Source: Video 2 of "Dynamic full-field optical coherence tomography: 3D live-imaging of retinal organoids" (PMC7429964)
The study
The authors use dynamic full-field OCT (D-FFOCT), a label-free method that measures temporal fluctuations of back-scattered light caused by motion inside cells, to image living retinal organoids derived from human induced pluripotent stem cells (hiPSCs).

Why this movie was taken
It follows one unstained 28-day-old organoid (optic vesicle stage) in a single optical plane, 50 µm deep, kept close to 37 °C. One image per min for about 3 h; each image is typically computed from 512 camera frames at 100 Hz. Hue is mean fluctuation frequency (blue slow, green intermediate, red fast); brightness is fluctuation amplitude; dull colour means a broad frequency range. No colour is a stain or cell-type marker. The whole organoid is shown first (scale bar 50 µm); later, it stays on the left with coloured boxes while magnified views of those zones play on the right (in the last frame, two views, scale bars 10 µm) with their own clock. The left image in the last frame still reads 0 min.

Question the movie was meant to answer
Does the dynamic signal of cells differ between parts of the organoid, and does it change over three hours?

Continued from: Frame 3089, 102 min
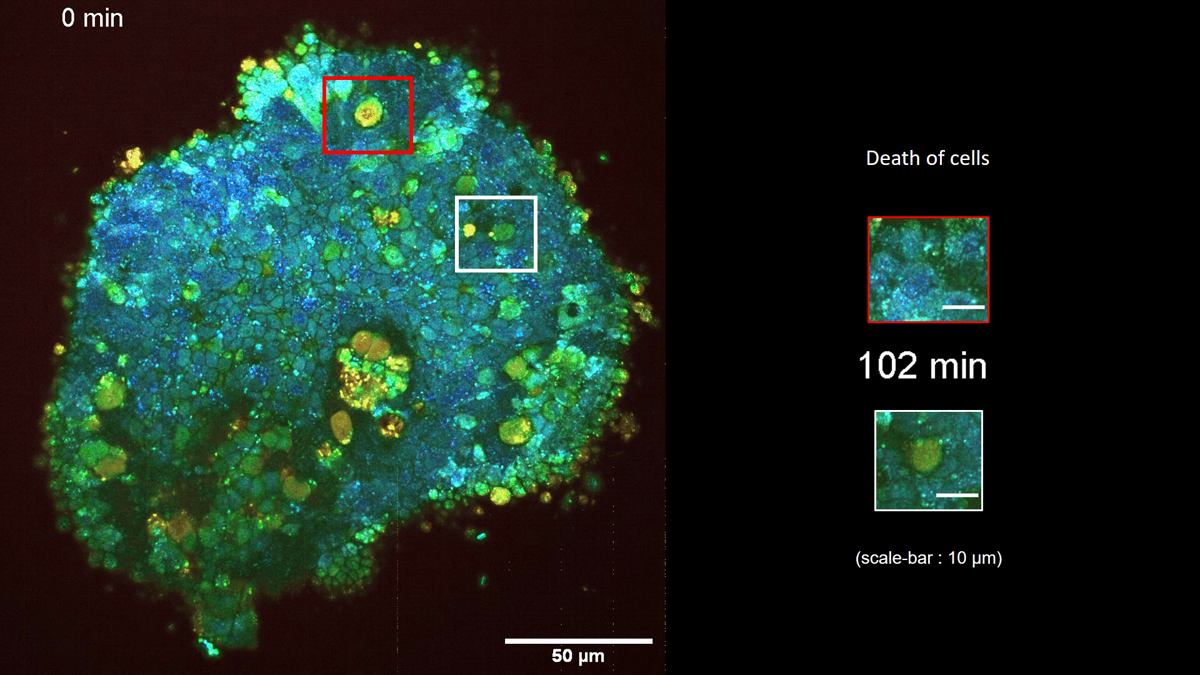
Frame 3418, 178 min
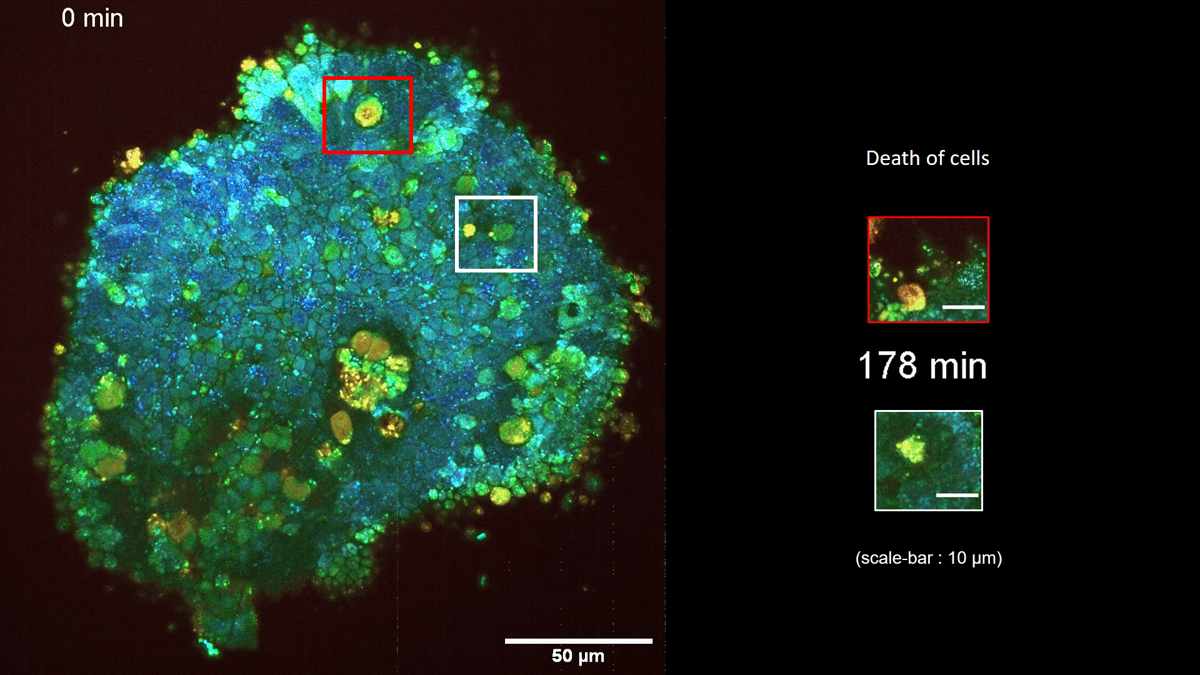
The oval cell at the second site reaches a late step that fits apoptosis. From 115 to 153 min it stays about 8 µm across, with dull, fast, broad-range fluctuations beneath a cap of brighter grains that comes and goes. The cap strengthens from about 157 min; between 165 and 173 min strongly fluctuating grains spread over the dull body, a remnant of which still shows at 170 min, and by 178 min a ragged granular body of about 6–7 µm occupies the same spot. The cell can be followed in small steps throughout, so this is very probably the same cell rather than a newcomer. A long dull phase followed by condensation and fragmentation within about 8 min would suit a cell committed to dying, and strengthens that reading over stress alone. The cap could be blebs, or a neighbour's phagocytic process spreading over the corpse, though no uptake is seen.

Near the fan, the organoid is losing its edge. Fast granular cells enter from the surface side by about 110 min, then the slow, packed cells, probably progenitors, give way to dark space, scattered debris-like bodies and, from about 167 min, a fast round body about 7 µm across. That body is not the original cell returning. Shedding and retraction are likely, but tilting of the tissue through the plane could contribute.

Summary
Packed cells in this organoid, probably neuroepithelial progenitors, fluctuate slowly at 0 min as their organelles and cytoplasm move. Scattered round cells, the central pocket's cluster and cells near the edges fluctuate faster. Over three hours this pattern remodels, and the section loses nearly 30% of its area.

The upper fan leaves the plane by 33 min. In the pocket, a smooth oval cell turns granular by 35–39 min and is gone by about 60 min; one of two large ringed bodies breaks into grains by 66–77 min, and the other slides toward the pocket's rim and vanishes within about 3 min after 110 min. Near the fan, a round cell turns granular by 10–17 min, shrinks and disappears by 83–85 min without visible daughters. In the second site, an oval cell keeps broad, fast fluctuations until grains spread over it at 165–173 min, leaving a ragged granular body.

The margin beside the pocket is concave by 100 min and deepens into a cleft from about 125 min, and the right lobe gains a sharp boundary by 153–167 min. Local death, shedding and tissue deformation are likely. The organoid also probably tilts: compared with the authors' depth stack of it, its left and top come to show shallower tissue and its right lobe deeper tissue.

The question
The movie answers the question partly. It shows clearly that cells differ between regions: at 0 min, slow packed tissue surrounds the fast pocket and round cells, and intermediate-speed cells sit in the right lobe. It also shows change over three hours, best in the paired close-ups from 1 to 178 min, where nearby cells follow separate schedules and the tissue around the second site stays at one level to about 100 min.

It does not establish causes. Death is supported by shrinkage and fragmentation. Differentiation is weakly supported, because similar packed cells already lay deeper in the right lobe and could have been lifted into the plane. The cleft is probably real deformation, since no sampled depth-stack plane down to about 75 µm shows one; a 29-day-old organoid imaged the same way kept its outline for three hours, so such reshaping is not inherent to the method. With one organoid and no fate or death marker, these readings remain provisional.

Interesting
1. Some fast cells go from smooth to granular to lost, over roughly 40–85 min. This could be apoptotic condensation and clearance; I am moderately confident, and more so for the second-site cell, which can be followed almost minute by minute into its granular form. Frequent z-stacks with a caspase-3/7 reporter, with and without caspase inhibitor, would test this.

2. The pocket's last large body leaves within about 3 min, and about 12 min later a gap opens beside it among fast granular cells. The pocket may have emptied toward a weak spot where death loosened adhesion, or folding might expose cells already there. My confidence is low. Membrane-labelled volumes, comparing caspase and myosin inhibition, could separate these.

3. In the right lobe, brighter, faster cells narrow into a line between two tissues. This could be compartment sorting, but a bulge or fold raising deeper cells is at least as likely; I am fairly sure of the boundary, unsure of its cause. Tracking cells in 3D, then staining the same organoid for VSX2, MITF and early neuronal markers, would help.

